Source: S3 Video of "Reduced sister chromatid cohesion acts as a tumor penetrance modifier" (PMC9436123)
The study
The authors use zebrafish, mice and human tumour data to ask what happens when one copy of esco2 is lost. ESCO2 establishes cohesion between sister chromatids during S phase. Part of the work films single cells dividing in living embryos.

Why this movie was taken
It is one of a set of divisions filmed in wild-type and esco2 heterozygous siblings; this one is from a heterozygous (esco2 +/m) embryo, 24 hours post-fertilization, anaesthetised and embedded in agarose. DNA is green (H2A.F/Z-EGFP) and cell membranes are red (CaaX-mCherry), both from injected mRNA. Single panel: a cropped 3D projection of a confocal z-stack of the tail (60x objective), about 40 µm deep according to the text; the printed calibration gives 0.21 µm in x and y, a 2 µm z-step and 50 µm depth, while the caption says 3 µm steps. One stack was taken every 2 min; the file repeats frames, with about 16 distinct images. No clock or scale bar is visible in the frames supplied.

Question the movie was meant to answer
How do the chromosomes behave over time in a cell of this genotype, and how does any division proceed?

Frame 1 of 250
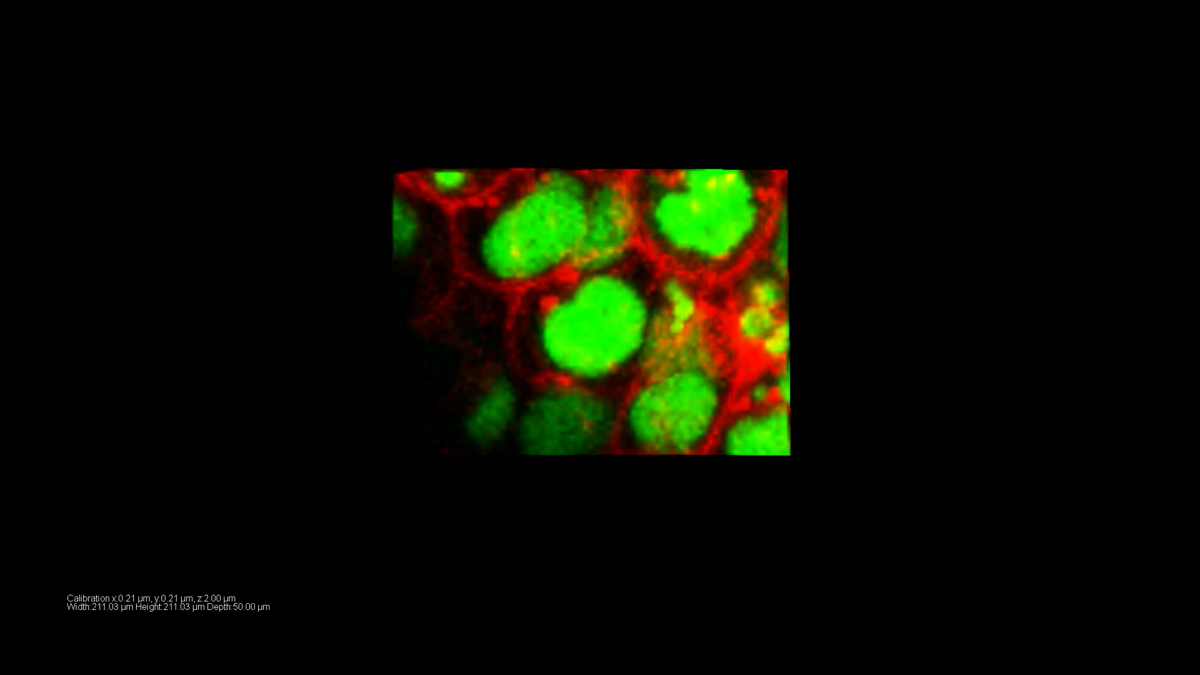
These are cells in the tail of a living 24-hour zebrafish embryo, a growing tissue in which many cells still cycle. H2A.F/Z-EGFP is incorporated into nucleosomes and so reports chromatin, while CaaX-mCherry is lipid-anchored to the plasma membrane and outlines each cell. In S phase, Esco2 acetylates the cohesin subunit Smc3, locking cohesin around the new sister chromatids. In a normal mitosis that linkage holds sisters together against spindle pull until all kinetochores are attached, then separase cuts it and the sisters part. This embryo has one working esco2 copy, so the test is whether its chromosomes align, separate and are shared out cleanly.

One large cell, partly outside the crop, is probably already in prometaphase: its chromatin is a bright, lobed mass with an uneven edge inside a rounded membrane. The large cell in the middle has not visibly entered division, because its chromatin fills a rounded, notched nucleus with no separate chromosomes or metaphase plate. Its strong, partly saturated histone signal could mean G2 or early prophase, but uneven mRNA inheritance could explain it too. The other neighbours have intact, interphase-like nuclei. Beside the central nucleus lies a small beaded chromatin clump, and farther off are compact round bodies, some ring-like, carrying both markers. These are probably fragments of dying or engulfed cells; one frame cannot link them to missegregation or genotype.

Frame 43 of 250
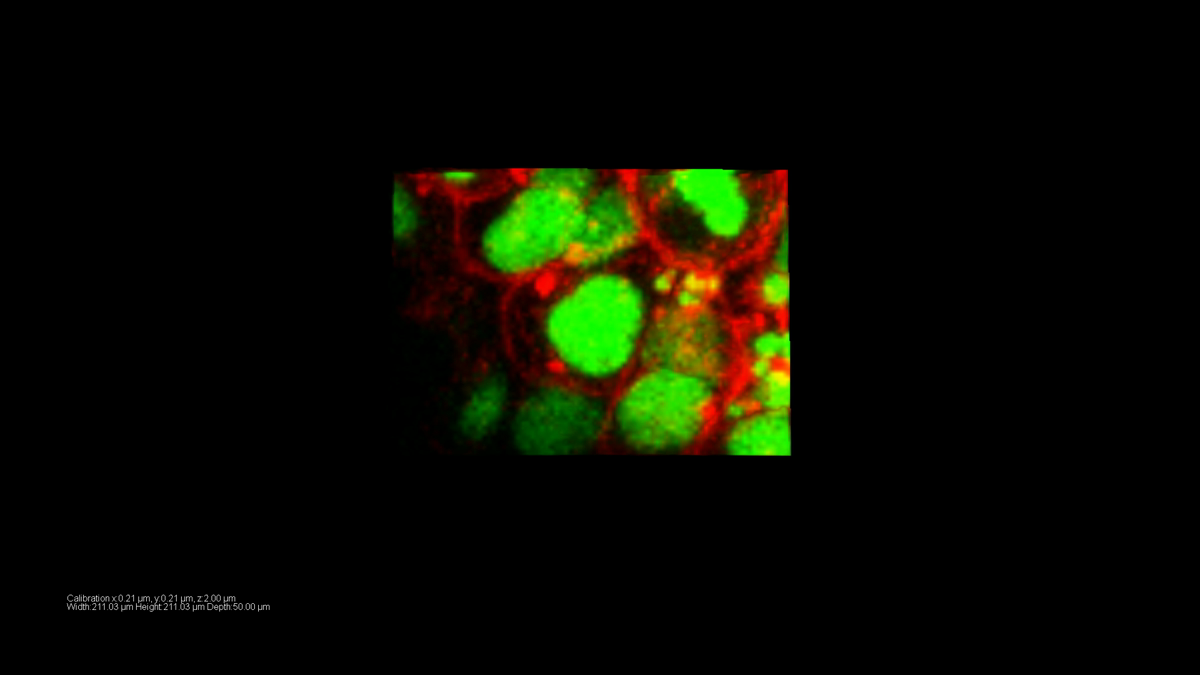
The large neighbour of the central cell, on the side away from the faint nuclei, is dividing: over roughly 6 minutes it goes from prometaphase to a metaphase-like plate. Its broad, lobed chromatin first grows a jagged edge, as individual chromosome arms project into the cytoplasm, then narrows by about 4 minutes to a compact bar in a rounded cell. Spindle microtubules are probably capturing kinetochores and drawing chromosomes to the equator, with cohesin resisting their pull. The bar then tilts by roughly 50 degrees in one stack, probably because the spindle rotates. A small histone-positive body beside the forming plate is clear in one stack but not the next; it could be a late-congressing chromosome or debris, and the crop hides part of the cell.

The central cell is still undivided: its nucleus loses its notch but shows no condensed chromosomes. The beaded clump beside it has broken into several round bodies, which fits cell-corpse fragments rather than a mitosis.

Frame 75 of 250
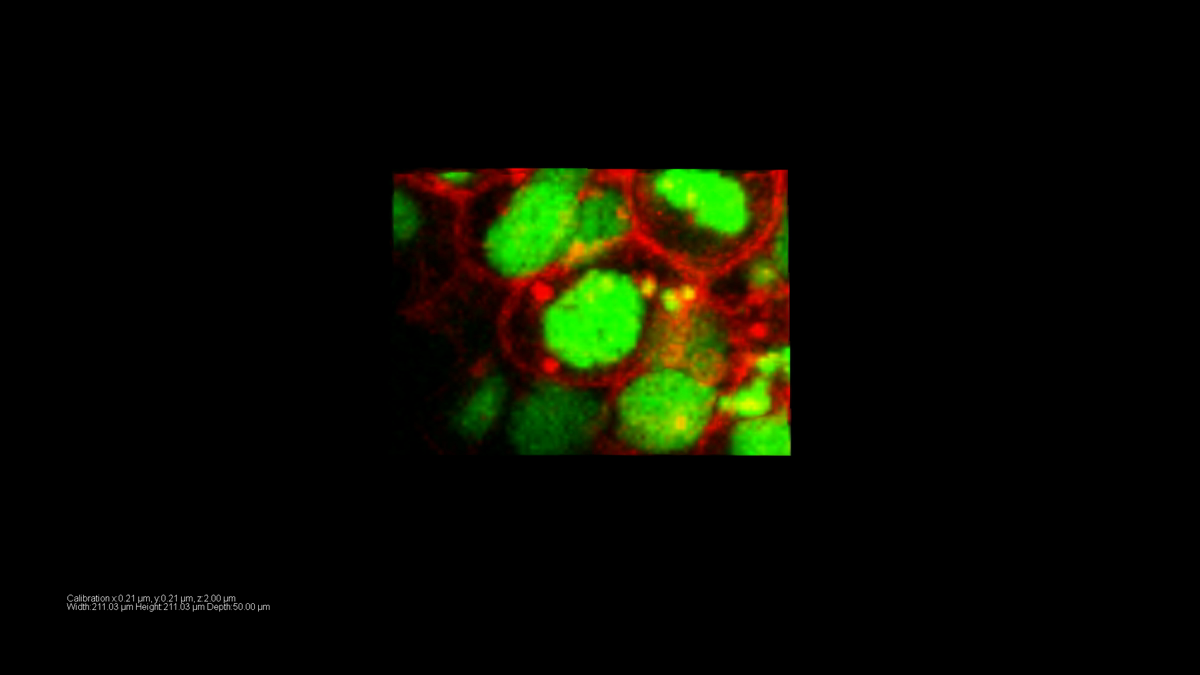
The dividing neighbour is still holding its sister chromatids together. Over about 4 minutes its chromatin stays a single thick bar that swings a further 20 degrees or so within the rounded cell, with no gap opening into two sets. The plate probably reorients with its spindle, as metaphase spindles often do in embryonic tissue. The spindle checkpoint may still be waiting for attachments, but a few minutes is no evidence of delay. The bar's uneven edge could be chromosomes not yet tightly aligned, or the projection catching it obliquely, and no separate chromosome can be followed away from it.

The central cell may now be entering mitosis: its chromatin edge turns scalloped and fine dark gaps break up the interior, while its membrane outline stays elongated. That fits prophase condensation, though slightly reduced signal saturation could also expose this texture.

Nearby, the corpse-like fragments shift, and one dual-marker body comes to lie against the still intact central nucleus, apparently inside that cell's outline. Ring-shaped, membrane-marked bodies become clearer in the faint granular cell next to it, probably phagosomes digesting debris.

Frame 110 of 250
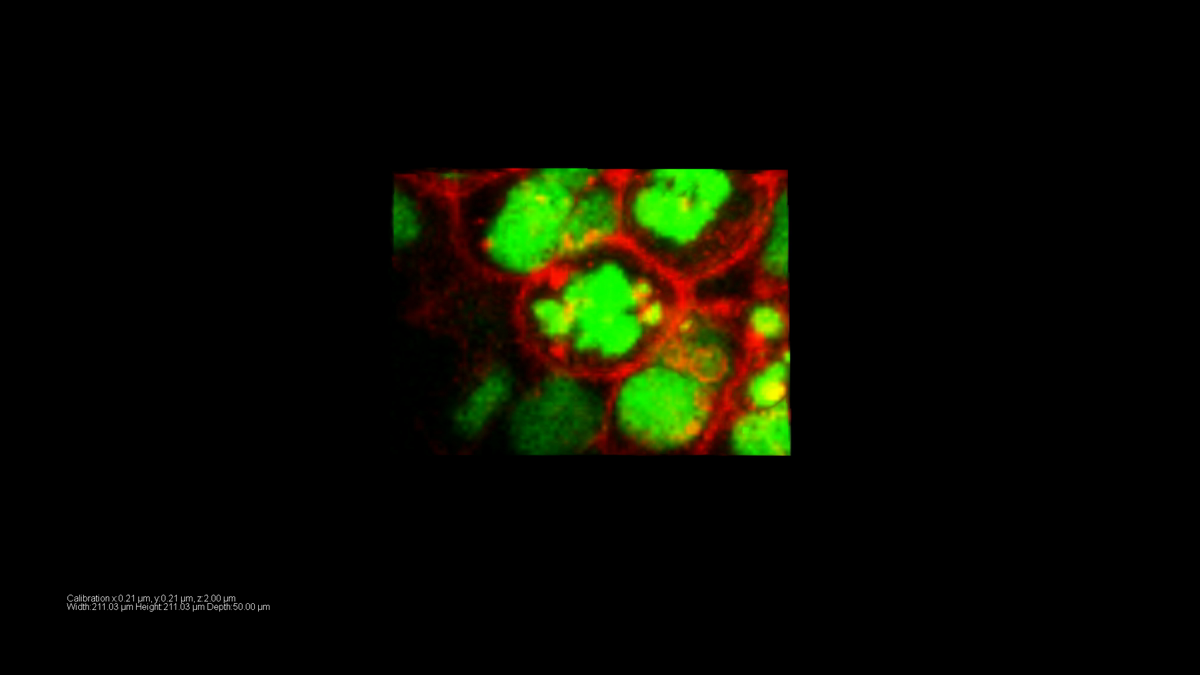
The central cell has entered mitosis and is in prometaphase. Within one stack, about 2 minutes after its nucleus was still round and scalloped, the chromatin becomes a deeply lobed mass with chromosome arms projecting into the cytoplasm, and the elongated cell rounds up. The nuclear envelope has therefore probably broken down, letting spindle microtubules reach the kinetochores. The change settles the earlier doubt: the texture was condensation, not just reduced saturation.

By the second stack a chromatin cluster sits apart from the main mass, on the side away from the granular cell. It was a lobe of the mass one stack earlier, so it may be chromosomes not yet congressed, which is normal this early. CaaX-mCherry spots lie where it meets the main mass, so in this projection membrane signal alone does not identify debris. The small bodies on the opposite side carry both markers and were already outside the nucleus before it broke up, which is the stronger reason to read them as debris, perhaps engulfed, rather than lost chromosomes.

The neighbour has still not clearly separated its sisters. Its bar bends, then broadens into a ragged, gapped mass, either a plate turning toward face-on, loosened alignment, or sisters just beginning to part.

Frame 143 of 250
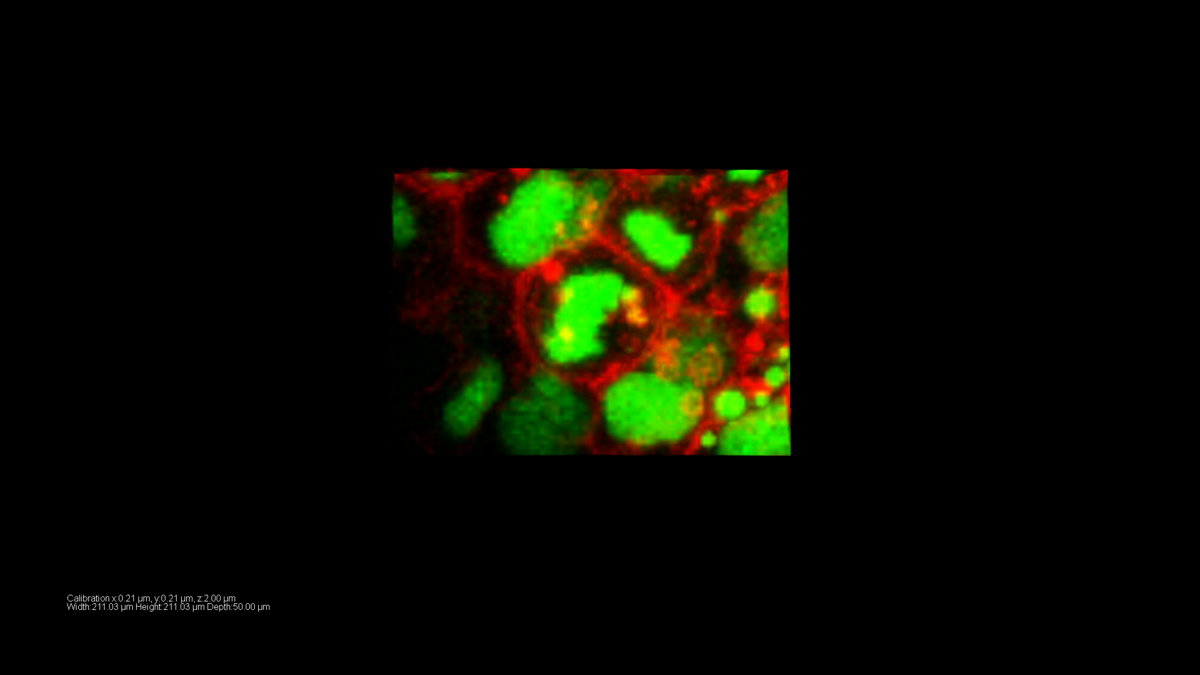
The neighbour has released its sister chromatids. Within about 2 minutes its ragged mass is replaced by a compact bar and a second chromatin set at the edge of the crop, roughly opposite across the cell. This fits anaphase: the checkpoint was probably satisfied, so separase cut cohesin. The broad, gapped mass of the stack before was therefore probably already beginning to split. By the next stack CaaX-mCherry marks an indented boundary close behind the retained set, suggesting furrow ingression. No bridge or clear lagging chromosome is visible between the sets, but the far set is cropped, so equal sharing cannot be judged. A tiny speck at the new boundary could be debris.

The central cell is congressing its chromosomes: its separate cluster persists for one stack, joined to the mass by a narrow neck, then merges with or is overlapped by a broad, bent plate, favouring late congression over loss. The dual-marker bodies on the opposite side come to lie against the plate's edge but remain distinct from it. Its sisters have not visibly separated.

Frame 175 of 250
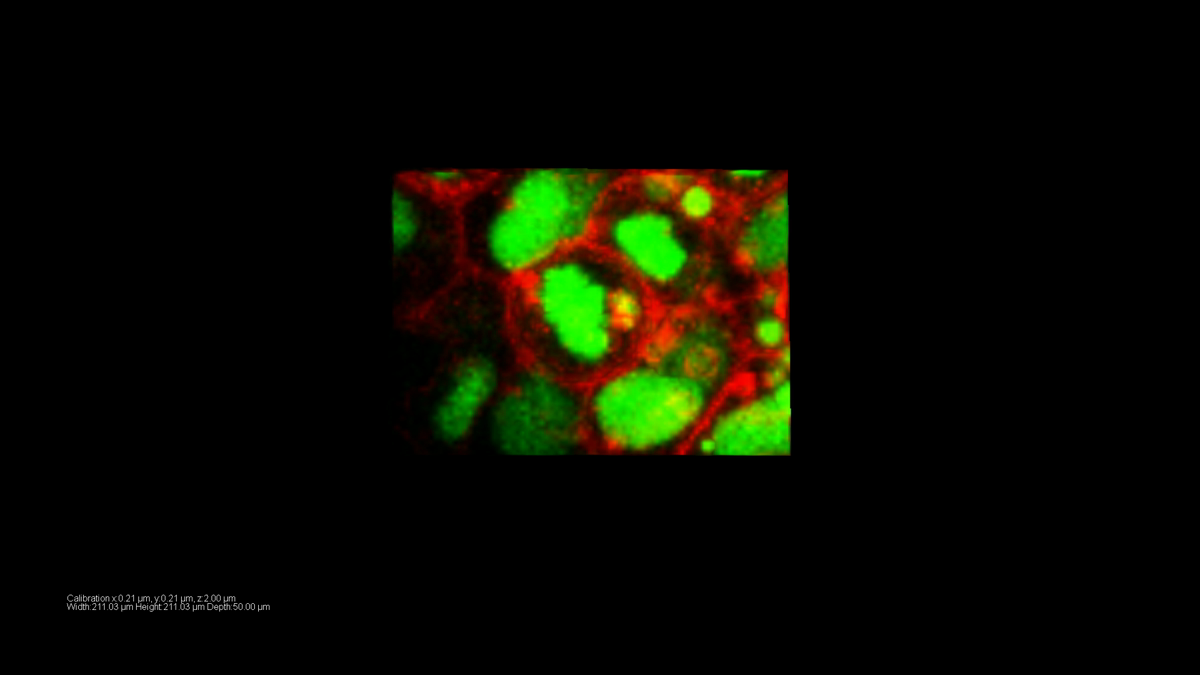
The central cell is still holding its sister chromatids together at metaphase while the plate changes orientation. Over about 4 minutes its bent plate broadens into a jagged-edged oval, then becomes a straighter bar of similar thickness, lying at an angle some 55-60 degrees from where it began. The spindle probably swung the plate partly toward face-on and back, so the broad stage need not mean lost alignment. The separate cluster has not reappeared, which strengthens the case for late congression. The dual-marker material stays beside the plate, on what is probably a pole-facing side. Its presence outside the nucleus before breakdown still favours debris, though a stray chromosome hidden there cannot be excluded.

In the neighbour, the visible daughter's chromatin grows wider, by about a third in projected area, but stays compact and notched, perhaps beginning telophase decondensation. A round body carrying histone and some membrane signal appears near it, at the new cell boundary; it resembles the corpse fragments, which are shifting nearby, and no link to the daughter's chromatin is seen. It is therefore more likely mobile debris than a micronucleus.

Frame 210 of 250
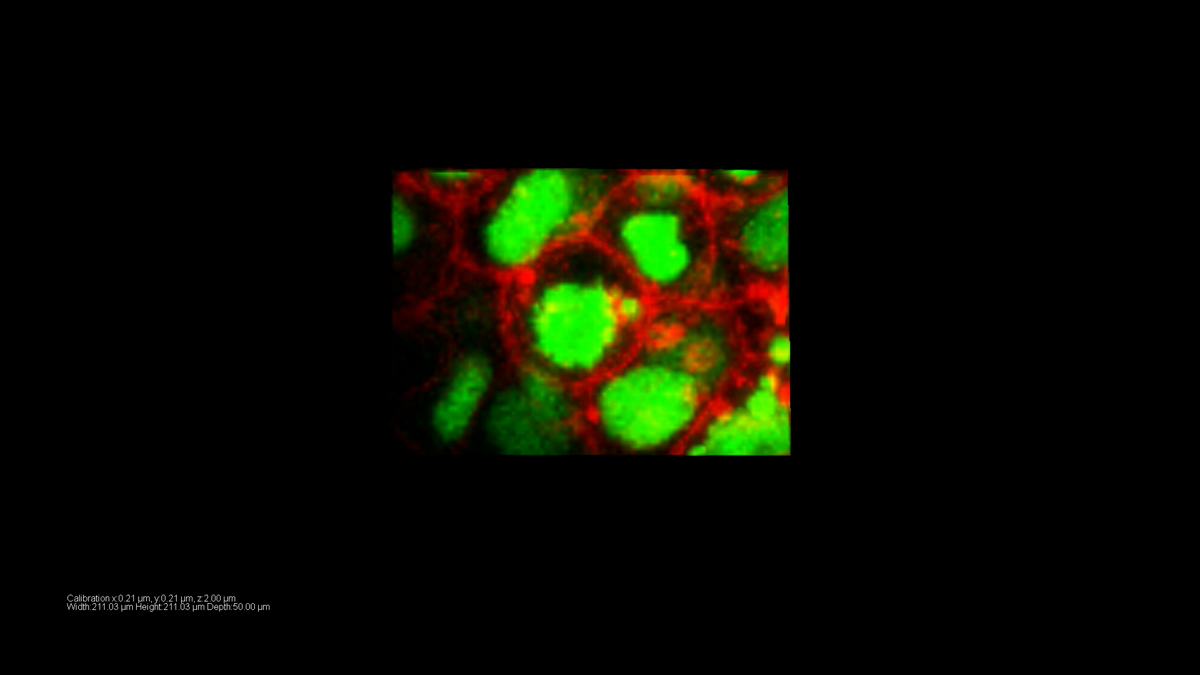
The central cell is still in metaphase or at the very start of anaphase, about 14 minutes after prometaphase became clear, with no open gap between sister sets. Its bar first becomes ragged, with chromosome arms forking from one end, then broadens within one stack into a rounded disc with a serrated rim. The sisters may just have begun to part side by side: a thin, fainter seam crosses the disc, which no earlier metaphase stage showed, and the disc is shorter than the plate was long. A spindle that has swung the plate face-on, with a thin centre, could look similar, and loosened alignment is also possible. This wait alone does not show a checkpoint delay.

The dual-marker cluster now meets the disc's edge, but a small round body within it remains distinct. Contact may be only overlap, so debris remains more likely than a lost chromosome.

The neighbour's visible daughter keeps one compact, notched chromatin mass enclosed by CaaX-mCherry, consistent with telophase before obvious decondensation. The round body near it shrinks in the first stack beside membrane-rich material and is then no longer seen, which supports mobile debris over a micronucleus.

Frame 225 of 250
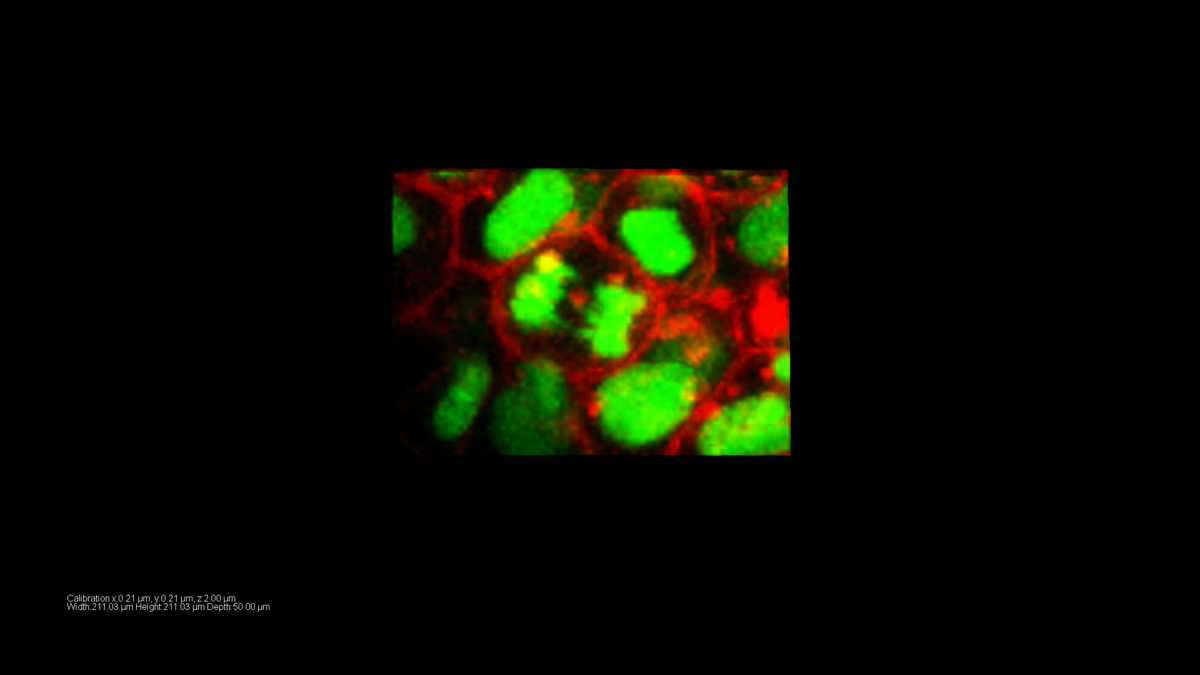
The central cell has cut the cohesion between its sister chromatids and is in anaphase. Within about one stack, the disc gives way to two chromatin sets well apart inside one rounded, unfurrowed cell. Each set is about as long as the disc and half as wide, so the seamed disc was probably early anaphase seen from the side, though a face-on plate that turned quickly is still possible. Arms trail as short spikes toward the gap, as expected if kinetochore microtubules pull centromeres poleward. The spindle checkpoint was therefore probably satisfied, letting separase act within roughly 14-16 minutes of clear prometaphase. That is no sign of a long arrest: in earlier wild-type embryos, mitosis from envelope breakdown to nuclear re-formation averaged 21 minutes (PMC4527282).

Faint chromatin strands reach across the gap, but no thick bridge spans it. They are probably the last chromosome arms to part. The body between the sets carries mainly CaaX-mCherry, so it is more likely membrane debris than a lagging chromosome. The bright body over the far end of one set was a histone-free, CaaX-mCherry body before it overlapped the chromatin. The pole-facing knob on the other set matches the earlier dual-marker body; it could still hide a stray chromosome, and equal sharing cannot be judged from projected shape.

The neighbour's visible daughter has slightly larger, rounder chromatin with a shallower notch, probably early decondensation as its nucleus re-forms.

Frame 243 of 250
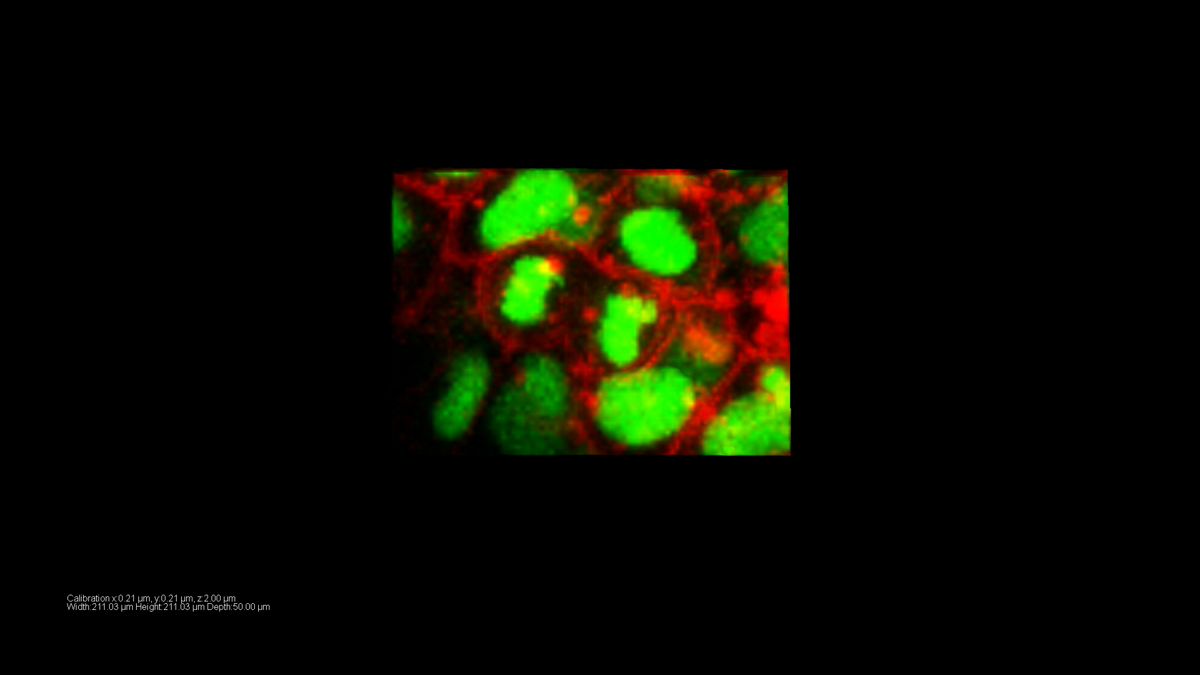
The central cell is moving from anaphase toward telophase. Within about one stack, its two chromatin sets move roughly a third farther apart, and the spiky arms mostly retract into compact, smooth-edged bars. The CaaX-mCherry outline lengthens along the same axis, as expected in anaphase B, when sliding spindle microtubules and cortical pulling probably push the poles apart. The membrane now dips between the sets, giving the cell a two-lobed outline, so a cleavage furrow has probably begun, but no complete boundary divides the cell.

The faint strands have gone and no chromatin bridge or clear lagging chromosome lies in the gap, so the last arms came apart within about 2 minutes. One set keeps a short, hooked spur, probably a late-retracting arm, beside a body that is mainly CaaX-mCherry and looks partly histone-positive only where it overlaps the chromatin. On the pole-facing side of the other, a dual-marker knob is now more distinct and has travelled with the chromatin. Adhering debris still seems likelier, but a stray chromosome remains possible.

The neighbour's daughter has almost lost its notch and become a smooth oval, supporting nuclear re-formation.

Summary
In S phase, Esco2 acetylates cohesin so that sister chromatids stay linked until separase cuts them at anaphase. Here two neighbouring tail cells with one working esco2 copy divide within about 30 minutes (times estimated from 2-minute stacks). The first cell is probably already in prometaphase at the start, aligns its chromosomes within about 4-6 minutes, swings its plate, then separates its sisters by about 16 minutes. Its visible daughter stays compact, then rounds into a smooth oval by 30 minutes, consistent with nuclear re-formation.

The central cell shows condensing chromatin by about 10 minutes and is in clear prometaphase by 12. One chromosome cluster lies apart, then is no longer distinct once a bent plate forms by 18 minutes, probably through late congression. The plate changes orientation, then broadens at 26 minutes into a disc crossed by a faint seam, probably sisters starting to part, and two separated sets follow at 28. Faint strands between them are gone by 30 minutes, when the sets are farther apart and compact and a furrow is probably starting. Complete cytokinesis is not seen. Corpse-like fragments lie among these cells throughout.

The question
The movie answers partly. The central cell condenses (frame 75), enters prometaphase (93), congresses its chromosomes (110–143), holds a moving plate (175–194) and separates its sisters (210–243), within about 14-16 minutes of clear prometaphase. No thick bridge or clear lagging chromosome appears. The neighbour also separates its sisters (125), but its second set is cropped. One heterozygous cell can therefore complete anaphase without an obvious error at this resolution. The paper's wild-type sibling movie gives a useful comparison: that cell also turns its plate and has a minor congression defect, shows equally faint strands in anaphase, and takes more stacks (about 13 against 8) from irregular chromatin to separation. Earlier work found 21 minutes on average for wild-type mitosis, against about 80 with chromosome scattering in homozygous mutants (PMC4527282). Nothing here looks like that scattering or delay. A dual-marker knob beside one set (243) could hide a stray chromosome, small losses would escape detection, and recording stops before both daughter nuclei form. Single cells cannot establish an effect of genotype; many divisions would be needed.

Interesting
1. Dual-marker bodies lie beside the central nucleus before it breaks down, stay at the edge of the plate, and end up with one chromatin set. The cell may be passing engulfed debris to one daughter; a missegregated chromosome or micronucleus is the alternative. Zebrafish embryonic epithelial cells can engulf apoptotic bodies (PMC13522565). Confidence is moderate for debris. Test with a lysosomal dye, kinetochore and lamin markers, and longer filming.

2. Both plates change orientation over a few stacks, and both chromatin masses broaden in the stack before two sets appear. Cortical dynein may be turning the spindle, and the last broadening may be early anaphase rather than another turn. The wild-type sibling's plate also turns, so turning alone is no sign of weak cohesion. Confidence is moderate for rotation and for early anaphase, low for loosening cohesion. Image labelled tubulin and kinetochores in faster, isotropic stacks, comparing wild-type siblings.

3. Histone-positive fragments, and ring-like bodies in a faint granular cell, suggest cell death and clearance by a neighbour. The dead cells might be products of earlier faulty divisions, but their origin was not filmed. In homozygous esco2 mutants, apoptosis was seen in interphase cells rather than during mitosis (PMC4527282). Confidence is moderate for clearance and low for that origin. Test with annexin V and caspase-3 markers, lineage tracking, p53 knockdown and genotype comparison.

